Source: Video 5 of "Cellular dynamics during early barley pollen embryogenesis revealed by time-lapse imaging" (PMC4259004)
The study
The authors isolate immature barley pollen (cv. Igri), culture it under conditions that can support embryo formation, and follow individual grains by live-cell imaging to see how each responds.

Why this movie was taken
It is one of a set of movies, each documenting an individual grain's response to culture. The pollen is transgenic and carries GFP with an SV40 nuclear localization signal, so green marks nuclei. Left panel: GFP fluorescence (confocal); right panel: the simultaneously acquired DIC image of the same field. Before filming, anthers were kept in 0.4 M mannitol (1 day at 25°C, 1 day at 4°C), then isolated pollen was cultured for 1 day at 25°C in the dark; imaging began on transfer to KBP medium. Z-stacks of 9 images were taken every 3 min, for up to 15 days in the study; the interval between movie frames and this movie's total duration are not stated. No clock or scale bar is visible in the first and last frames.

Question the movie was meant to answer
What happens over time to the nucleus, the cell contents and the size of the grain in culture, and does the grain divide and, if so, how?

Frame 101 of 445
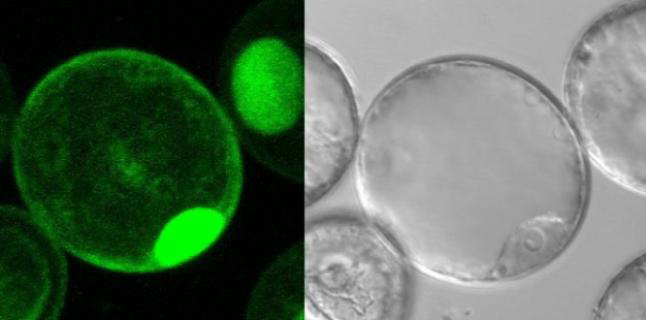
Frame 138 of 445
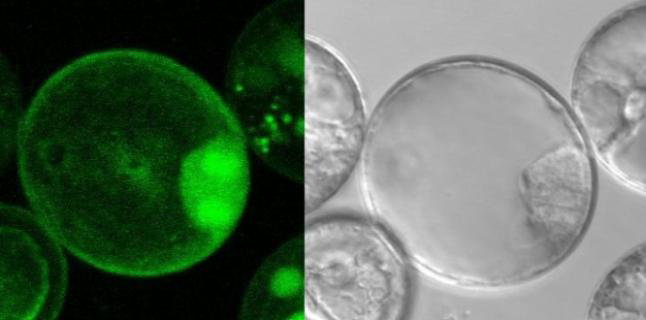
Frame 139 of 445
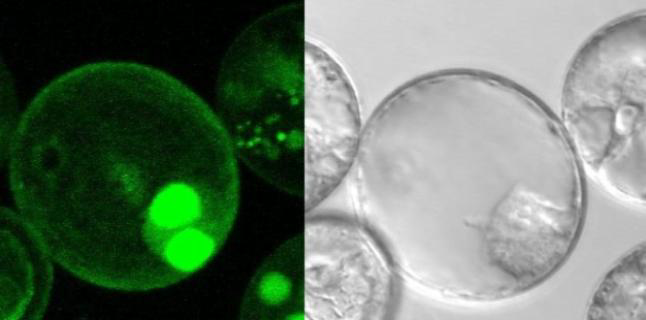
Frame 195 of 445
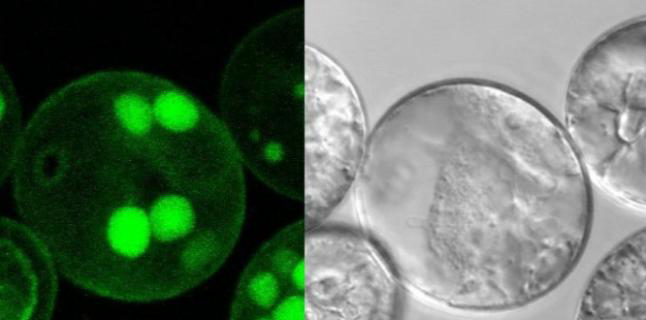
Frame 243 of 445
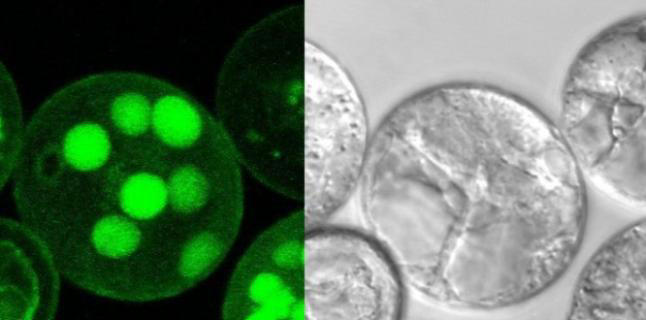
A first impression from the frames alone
The first mitosis looks tangential and gives near-equal nuclei, yet the daughters take strongly unequal fates. Seen: at 138 the two re-forming masses lie side by side along the wall, and at 139-140 both daughters are similar in size and saturated. By 153 one is dim, and by 165 it is barely visible against the wall while its sister stays bright and goes on to divide. Established: normal asymmetric pollen mitosis I usually has its spindle roughly perpendicular to the wall, and tangential or equal divisions are usually linked with symmetric fate. Inference: fate may have been set after nuclear division, by an off-centre curved plate or unequal cytoplasm, rather than by spindle orientation. The two usual criteria for a 'symmetric' division, orientation and nuclear size, may therefore misclassify this grain.

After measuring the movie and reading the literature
Pollen nuclei start near equal, then diverge
In this barley pollen grain the two nuclei from the first division look almost the same size at first, and over the next hours one shrinks and dims while the other goes on to divide; a second grain with an unequal division starts near equal too, so this early equality is probably ordinary.

What cannot be tested here comes first: the true spindle axis, the new wall, and the moment identity is set. The movie is flattened, has no wall or fate marker, and is sampled about every 24 minutes. It shows one such division.

In an ordinary pollen division one daughter is cut off against the wall as a small generative cell, and the other becomes the large vegetative cell (established). The first reader thought this grain broke the rule: a division parallel to the wall giving equal nuclei, yet unequal fates.

Part of this is seen. In frame 138 the re-forming masses have similar area (928 and 852 px) and an axis 87-88 degrees from the radius, although a lower threshold makes the lower mass larger. At 140 the areas differ by 6%; brightness there is saturated and uninformative. The nuclei then diverge: the ratio is 0.83 by 142, and from 148 to 165 the smaller nucleus falls from 141 to 56 grey levels above background while its sister stays saturated and a dead neighbour hardly changes. The sister divides at 168-170. A nucleus remains at the dim one's place to the end.

The tangential reading rests on one frame. At 139 the axis is 36 degrees from the radius, with one nucleus near the wall and the other deeper. The wall-side position matches the later dim nucleus, but the opposite pairing costs little more displacement. The pocket also slides along the wall.

Video6 is the only other asymmetric division I could follow early. Its nuclei begin at a ratio of 0.94 and fall to 0.59 by frame 8 and 0.43 by frame 40. So in 2 of 2 grains near-equal nuclei preceded unequal fate, and the equality needs no special mechanism. Video6 begins after mitosis, so it cannot say how its spindle lay. Tangential-looking pairs in 2 of 2 other movies (3 and 4) stay similar, but their segmentation is rough, and this grain's own nuclei lie tangentially after 141 with unequal fate. Nuclear position after mitosis is therefore a poor guide, for my reading as well as the first reader's.

The authors did not misclassify the grain: they call it type IV, asymmetric. Their figure omits the near-equal frames, though Figure 5A shows a similar early state. The nearest outside result is Brassica, where an asymmetric plane gives similar-sized nuclei (PMC11843592). What is left as new is a measured time course in one grain.

Verdict: divergence confirmed; fate set after a tangential, equal division unsupported, about 12%.

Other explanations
1) First reader: tangential, equal division, with fate set later by an off-centre or curved plate; and 2) tangential spindle rotated in telophase so that one daughter meets the wall. Together about 12%. For: 87-88 deg and radii 93/94 at 138, unequal fate with 75-86 deg at 141-165. Against: 36 deg at 139; the pocket itself slides along the wall; no curved plate seen in DIC. Untested: plate shape and 3D axis.
3) Cannot be resolved between projection, pocket sliding and rotation: about 15%.
4) Bleaching, focus or display scaling as the cause of dimming: about 3%; sister and dead grain do not dim, but planes were not available to exclude focus.
5) Degeneration of the dim nucleus as final state: unlikely, since a nucleus persists at that place to 445; identity is by position only.
Orientation as predictor: the comparison is weak. Tangential-looking pairs in Video4 (78-89 deg, frames 5-20) and Video3 (58-76 deg, frames 88-92) keep similar nuclei, but Video4's mitosis was not caught in resolved frames, Video3 also gives 37-45 deg at 105 and 120 with area ratios 0.84 and 0.44 from poor splits, and the main grain itself shows tangential nuclei after mitosis with unequal fate.

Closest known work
Nearest: PMC4259004 (source, opened): same grain, unequal fate and asymmetric class reported; left as new are only the measured early area ratio, axis and dimming course.
PMC11843592 (opened, passages): Brassica microspore time-lapse; asymmetric first embryogenic plane giving 'large, similarly sized nuclei', division plane predicts fate. Same: nuclear size does not reveal asymmetry. Differs: both daughters divide, other species, cells may derive from the vegetative cell.
PMC5825867 (opened, passages): vegetative fate is the default when pollen mitosis I or cytokinesis is blocked; no axis data.
PMC8215658 (opened, passages): lily generative and vegetative nuclei differ in proteins after asymmetric division; no early size course found.
PMC7648746, PMC3464609, PMC8656030: hits only, not opened.

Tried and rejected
Low-threshold automatic watershed failed at 138-140 and in touching frames; repeated with hand-placed seeds and several thresholds, where low thresholds at 139-140 still leaked and were discarded. Video3 and several Video4 frames gave merged or inconsistent splits. Bleaching was rejected with sister and dead-grain controls. The large change at 139 coincides with a shift of the grain; a splice was not specifically tested for beyond frame differences. Searches found no direct open report of initially equal generative and vegetative nuclei, which is not proof of absence.

